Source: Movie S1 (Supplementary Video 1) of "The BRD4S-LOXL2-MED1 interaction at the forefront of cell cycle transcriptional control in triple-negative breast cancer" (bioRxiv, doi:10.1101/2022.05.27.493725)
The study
The authors use cultured human triple-negative breast cancer cells and mouse tumour models to study the enzyme LOXL2 and the chromatin reader BRD4, by inhibiting or depleting them, and to test how they relate to cell proliferation and gene expression.

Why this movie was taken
It compares live MDA-MB-231 cells given DMSO (vehicle control, top row) or PXS5382, a small-molecule LOXL2 inhibitor (40 µM, bottom row). The cells express mTurquoise2-SLBP(18-126) (cyan), a cell-cycle reporter that accumulates in the nucleus during G1 and starts to be degraded in G2. They also express the nuclear marker H1-Maroon1, which is not among the labelled channels. Left column: brightfield merged with mTurquoise2; right column: mTurquoise2 alone. Non-confocal imaging, 20X objective, one image every 15 min for 96 h. No clock or scale bar is visible in the frames supplied.

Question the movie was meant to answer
Does the reporter signal in the cells, followed over time, differ between DMSO and the LOXL2 inhibitor, and if so how?

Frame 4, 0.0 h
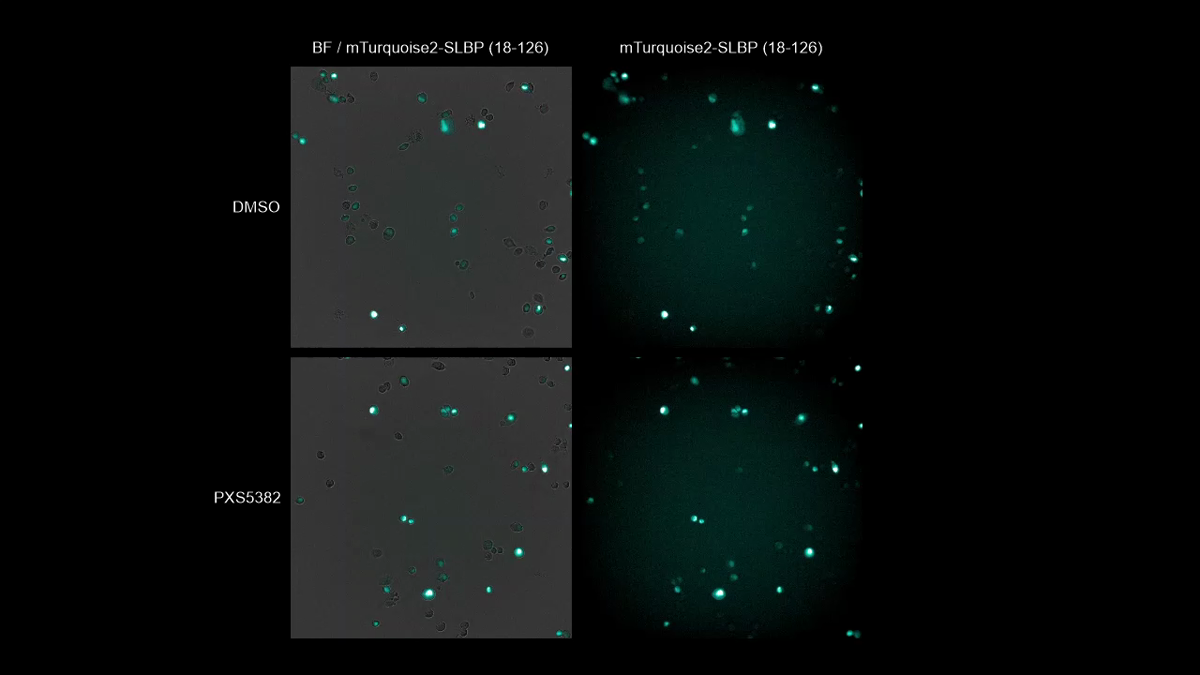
These are MDA-MB-231 cells, a triple-negative breast cancer line, each reporting on its own cell cycle through mTurquoise2-SLBP(18-126). SLBP binds the stem-loop of replication-dependent histone mRNAs, supporting histone supply while DNA is copied. In other work, this fragment builds up through G1, persists through S and is destroyed as cells enter G2, after CDK/cyclin phosphorylation marks it for the proteasome. A cycling cell should therefore brighten, dim before mitosis, and leave two daughters that refill. A cell held before G2 should keep its signal, although fluorescence alone cannot separate G1 from S. The experiment asks whether inhibiting LOXL2 with PXS5382 changes this rhythm, perhaps through genes that LOXL2 and BRD4 help express.

At the start, both populations are sparse, and many cells are compact and rounded, probably because they are not yet fully spread after plating. Reporter levels range from intense to barely detectable in neighbouring cells under both conditions, as expected of an unsynchronised population, though unequal transgene expression could also contribute. A few adjacent bright pairs may be recent sisters, but no division has been seen. No clear drug effect is evident yet; each cell's later rise and fall will be more informative than its starting brightness.

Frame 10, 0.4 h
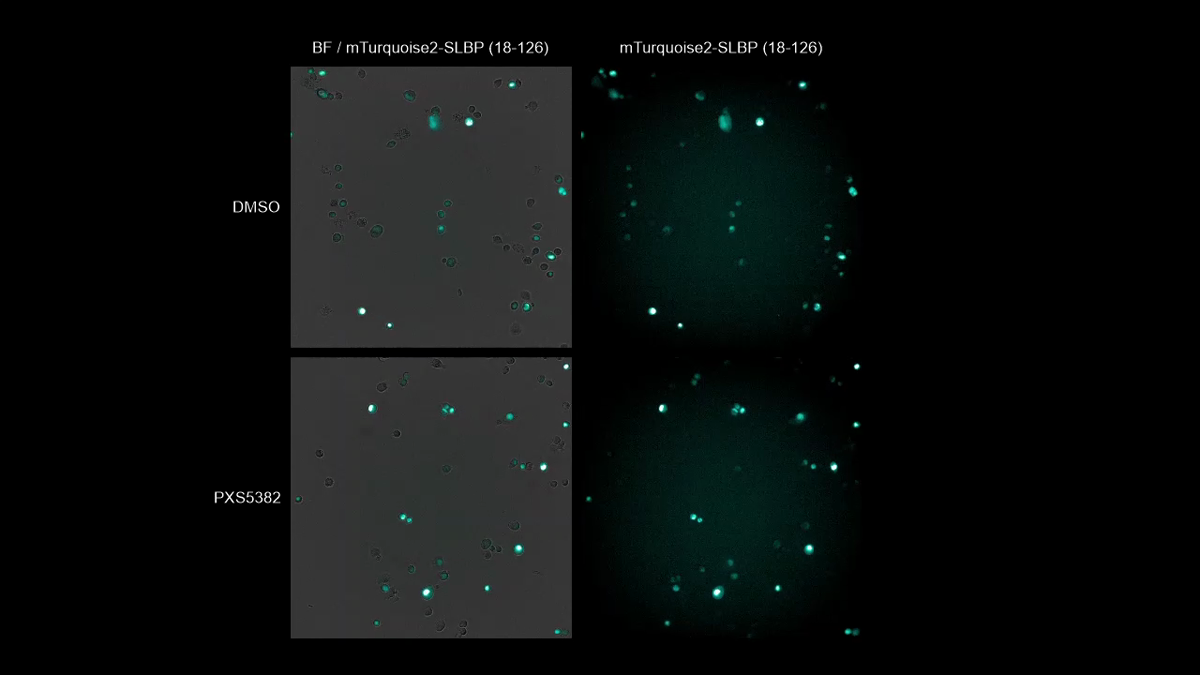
Most cells in both conditions hold their reporter level, as expected when synthesis and proteasomal destruction of the SLBP fragment play out over hours and only about 25 minutes have passed. Bright cells stay bright and dim neighbours stay dim, so their differences persist beyond a single image. The DMSO cells move sideways together, which is field displacement rather than migration, and it also explains the cells gained and lost at the edges.

One rounded, moderately labelled PXS5382-treated cell near the upper edge is replaced by two smaller, adjacent labelled bodies, each within its own round outline. Two loosely attached cells that had overlapped and rolled apart would look like this, since most cells have not yet gripped the dish. Division is also possible, and would be unsurprising this early: a cell already committed to mitosis could finish before LOXL2 inhibition altered gene expression. Most cells remain rounded, and no treatment difference is evident.

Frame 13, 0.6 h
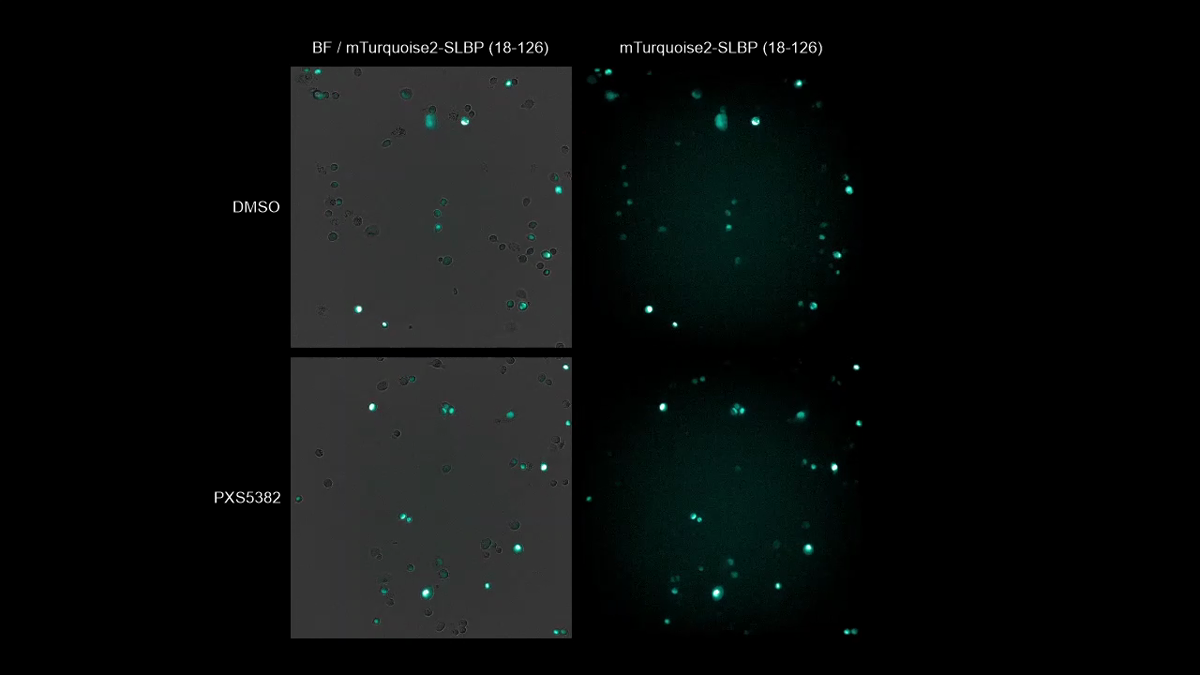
Little has changed in reporter level: over these few minutes, both DMSO and PXS5382-treated cells keep roughly the SLBP-fragment content they had, with bright nuclei still bright and dim neighbours still dim. No cell shows the sustained fall expected when CDK activity targets the fragment for destruction before G2, and none is clearly filling. Many cells are still rounded and weakly spread, so they can probably roll or tilt. That may be why one bright DMSO cell now shows an uneven, notched signal, although a focus change could do the same.

In the PXS5382 field, the two labelled bodies near the upper edge have moved from one above the other to side by side. Sisters can separate like this, but so can two loosely attached cells that were overlapping, so the division suggested earlier remains unproven. Neither reporter level nor behaviour yet separates the treatments, which is unsurprising if LOXL2 inhibition acts through gene expression over many hours.

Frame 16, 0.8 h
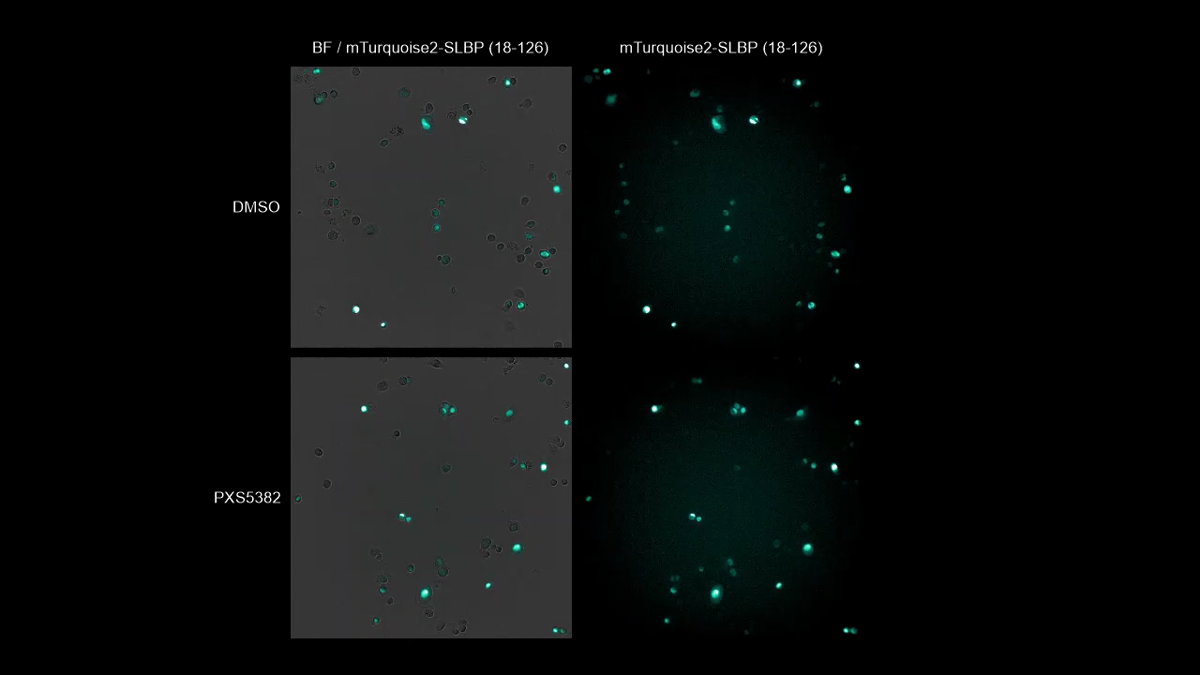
Neither population is changing its cell-cycle reporter in a sustained way: most DMSO and PXS5382-treated cells keep their bright or dim SLBP-fragment levels. What changes is mainly how individual cells sit and hold the reporter. In the large DMSO cell near the top, a broad, even signal becomes a brighter patch on one side with a dimmer remainder. Such a quick redistribution is more likely a nucleus turning, changing shape or coming into focus than new G1 synthesis.

Its bright neighbour, notched earlier, now has a dark band dividing the signal. This could be a lobed or folded nucleus, or a chromosome plate excluding residual reporter. The H1 marker would help decide; no daughters have separated, so this is not yet a division.

One bright PXS5382-treated cell moves about a cell diameter while its neighbours barely shift. Because it remains compact, it is probably weakly attached and rolling, although active migration is possible. No treatment difference is visible yet.

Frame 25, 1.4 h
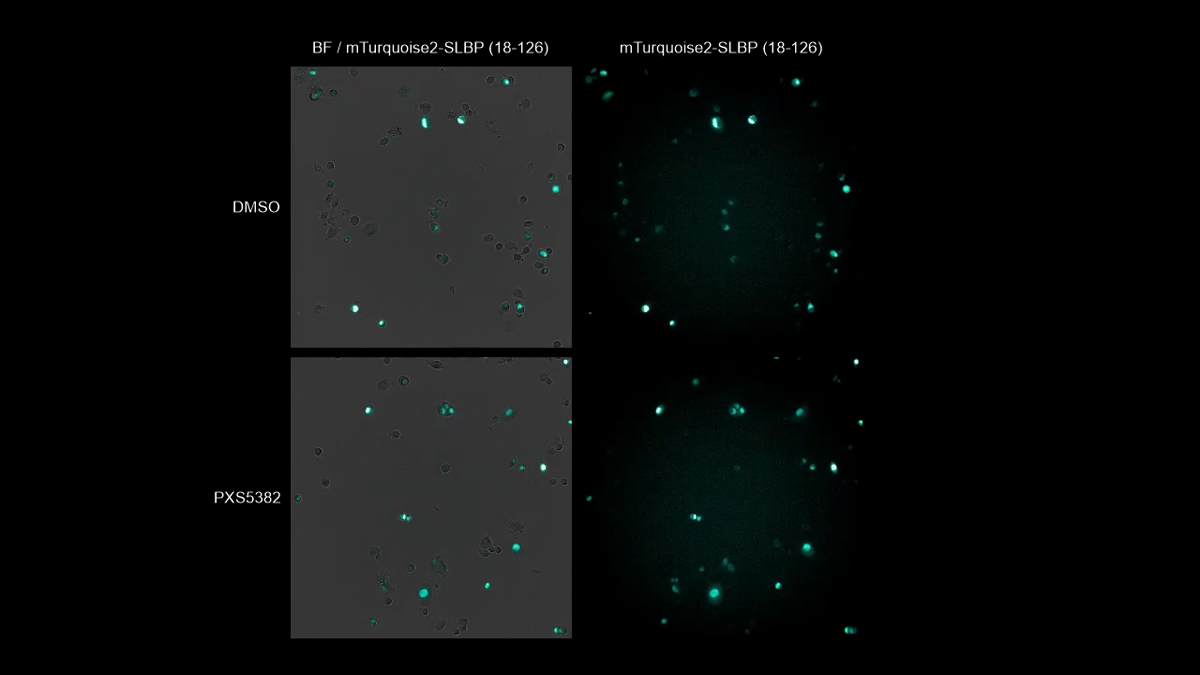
More cells are gripping the dish and spreading, while reporter turnover remains too slow to see. In both conditions a few rounded cells have become broader and more irregular, including cells in the left-hand DMSO cluster and one low in the PXS5382 field, probably as integrin adhesions form and actin pushes the edge outward. Attachment therefore still works under the inhibitor.

Near the upper edge of the PXS5382 field, the two labelled bodies have become one within a single round cell, and they stay that way. This argues against the division suggested earlier; a lobed nucleus turning in a loosely attached cell, or two overlapping cells, fits better. The nearby cluster now looks like three labelled bodies within one outline, possibly a multinucleate cell, though tightly packed cells could look the same.

In DMSO, the bright cell with the dark band has still not split after more than half an hour, making imminent anaphase less convincing. No treatment difference in reporter level is evident.

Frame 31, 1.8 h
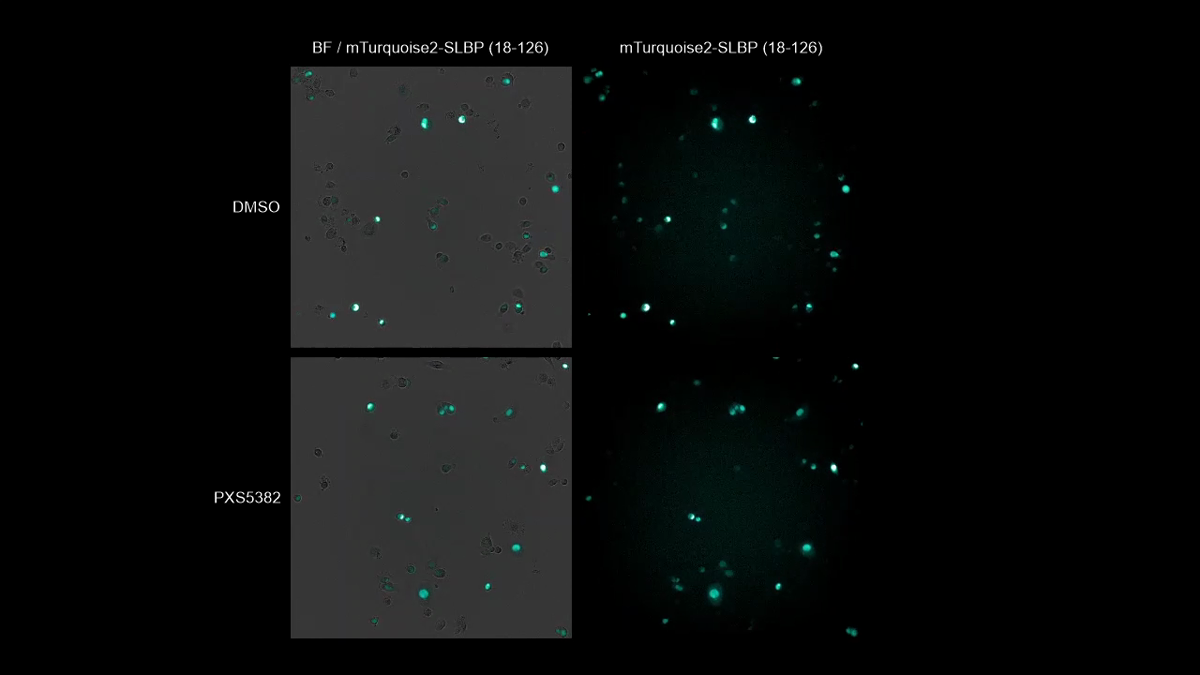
Some cells are still settling onto the dish, so the labelled population is changing without any change in cell cycle. In DMSO, a compact, intensely labelled cell appears beside the left-hand cluster from one image to the next, then shifts along it. A second turns up beside the bright cells lower down. The SLBP fragment takes hours to build up, so these are almost certainly loose, already filled cells drifting in, not cells switching on the reporter. A labelled PXS5382 cell at the right edge is lost just as abruptly, more likely by leaving the field or detaching than by proteasomal clearance.

The bright DMSO cell with the dark band is now a nearly whole body with only a small notch and no daughters. That further weakens the mitosis reading and favours a folded nucleus turning. The three labelled bodies in the PXS5382 cluster persist as they rearrange. Reporter levels in resident cells otherwise hold, with no treatment difference.

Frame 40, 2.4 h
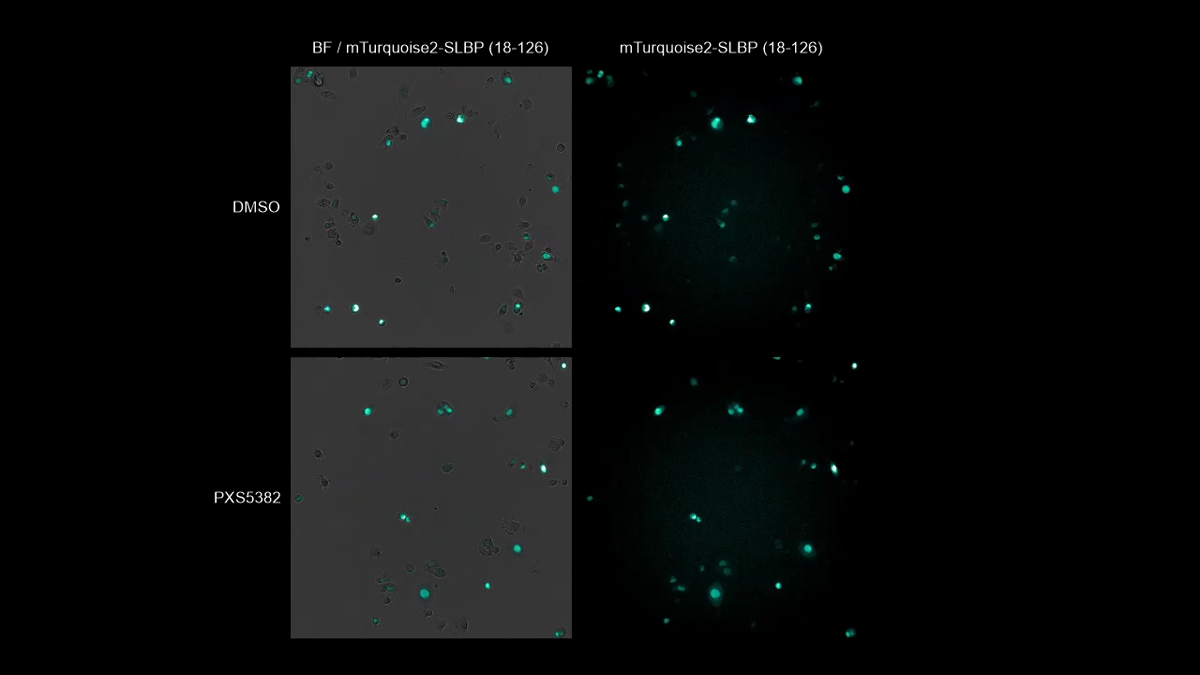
Cells in both conditions are moving from settling to polarised spreading, while their SLBP-fragment content stays nearly constant. In the central DMSO group, a rounded cell draws out into a wedge with a pointed end. In the PXS5382 field, a bright cell near the right edge lengthens, and the large labelled cell low in the field now shows an elongated faint halo around its nucleus. Actin-driven protrusion and new adhesions probably explain this, so LOXL2 inhibition has not blocked early spreading.

A labelled DMSO cell abruptly appears beside the weakly labelled group below the large bright cell, then shifts slightly. Like the earlier arrivals, it is probably a loose cell that had already filled with reporter. The formerly banded DMSO cell changes outline again but has still not divided, again favouring rotation or a lobed nucleus over mitosis. The three-bodied PXS5382 cluster persists. No clear reporter loss or treatment difference has emerged.

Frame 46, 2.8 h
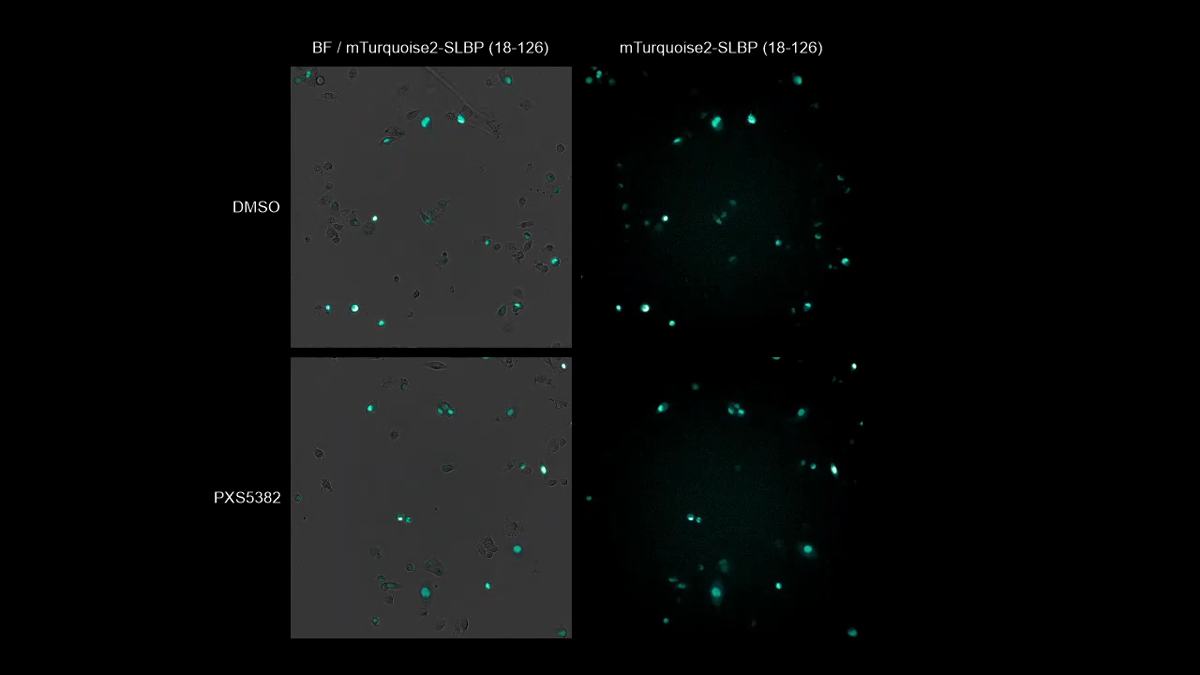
Cells in both conditions keep flattening, and their nuclei are now changing shape too. At upper left in DMSO, a compact labelled cell draws out into a spindle. Under PXS5382, the bright cell left of the three-bodied cluster lengthens, with the brightest signal toward one end. Spreading probably flattens and elongates the nucleus, so modest dimming in these cells need not mean SLBP-fragment destruction.

A bright, round DMSO cell at the right edge gives way within about 15 minutes to a small, faint, irregular remnant, which then persists. G2 degradation would dim an intact nucleus, usually more gradually, so detachment or lysis fits better. Another labelled cell abruptly appears nearer the middle of the field as that signal falls, then stays. It may be the same cell resettling, but that link is unproven.

The formerly notched DMSO cell looks more nearly whole and remains undivided. The three PXS5382 bodies are more distinctly separated but still grouped. No treatment difference is evident.

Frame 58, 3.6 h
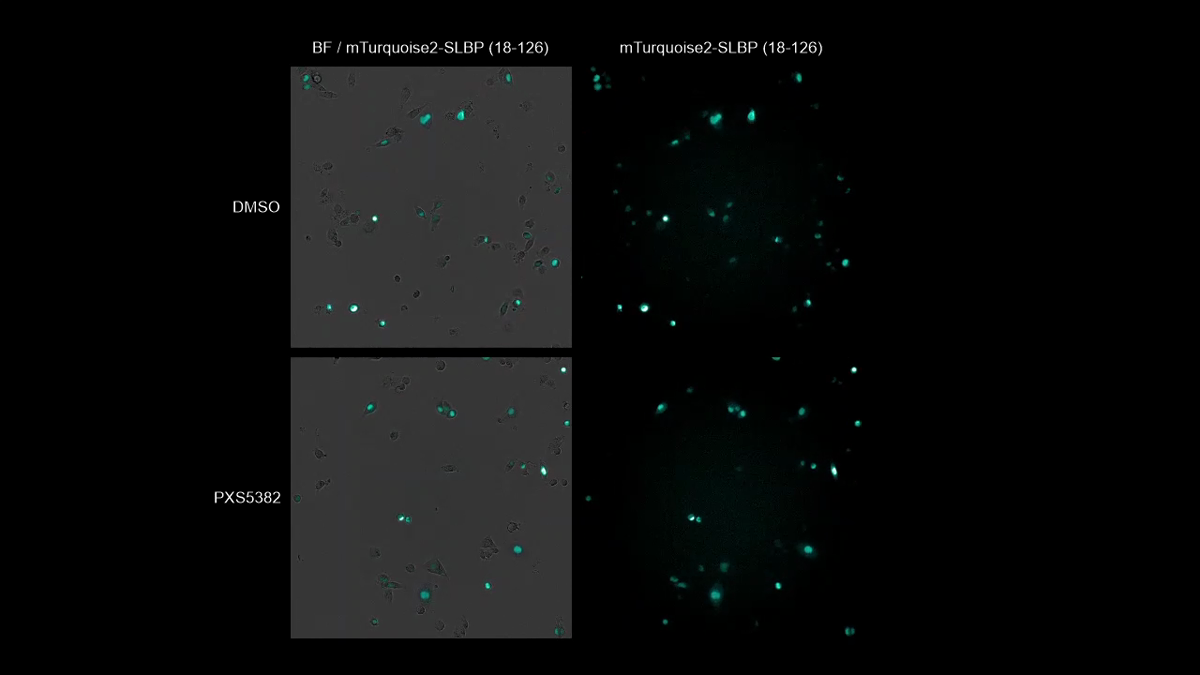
Cells are passing from spreading into active motility in both conditions, still without a sustained change in reporter level. In the central DMSO group, the wedge-shaped cell extends away from its neighbours first, then its labelled nucleus shifts in that direction, leaving the three nuclei more widely spaced. This order suggests that actin-driven protrusion comes first and contractile forces then bring the nucleus along.

Under PXS5382, the bright upper-left cell becomes a pointed spindle, a weakly labelled cell low in the field broadens into a triangle, and one body of the three-bodied cluster moves outward. That separation favours neighbouring cells over one multinucleate cell.

The formerly notched DMSO cell briefly shows a narrow labelled projection, then becomes teardrop-shaped, so its nucleus may be deforming or some reporter may lie in the cytoplasm. At the lower-right corner of the PXS5382 field, two side-by-side labelled bodies are resolved again. The same two were already distinct at the start and had rolled over one another in between, so they are neighbouring cells rather than a new division. No treatment difference is evident.

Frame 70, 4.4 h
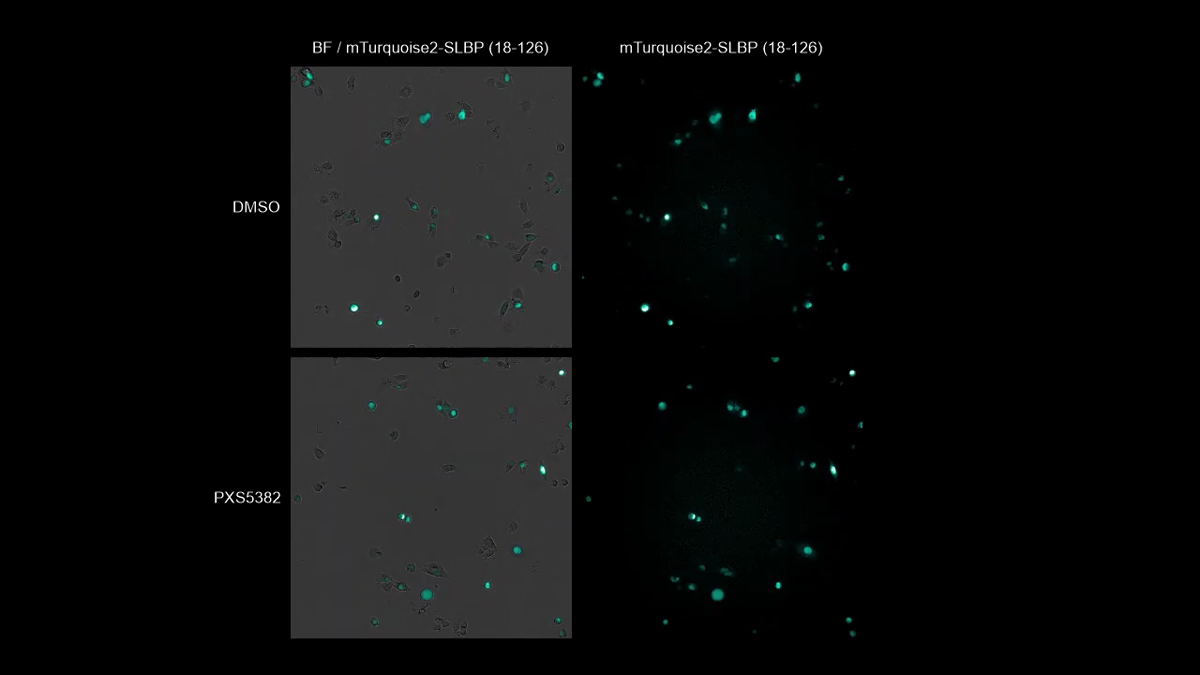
Two well-spread cells under PXS5382 now reverse their spreading, and one looks like a cell entering mitosis. The large cell low in the field kept a bright nucleus inside a faint cytoplasmic halo until shortly before 4.4 h; it is now a round, nearly even disc. Nuclear envelope breakdown during mitotic rounding would let the SLBP fragment flood the cell like this, implying incomplete destruction in G2. Rounding before death, or defocus, could look similar, so daughters are the test. The upper-left spindle also pulls in and rounds, which may be simple retraction.

The two neighbouring cells at the lower-right corner, labelled separately since the start, now move clearly apart; this is early motility, not daughters separating.

In DMSO, a bright cell at lower left fades to a dim smear and is gone by about 4.2 h, leaving granular remains, so it probably died or detached; proteasomal clearance is slower. The central group keeps dispersing as its leading cell lengthens. These few events do not establish a treatment difference.

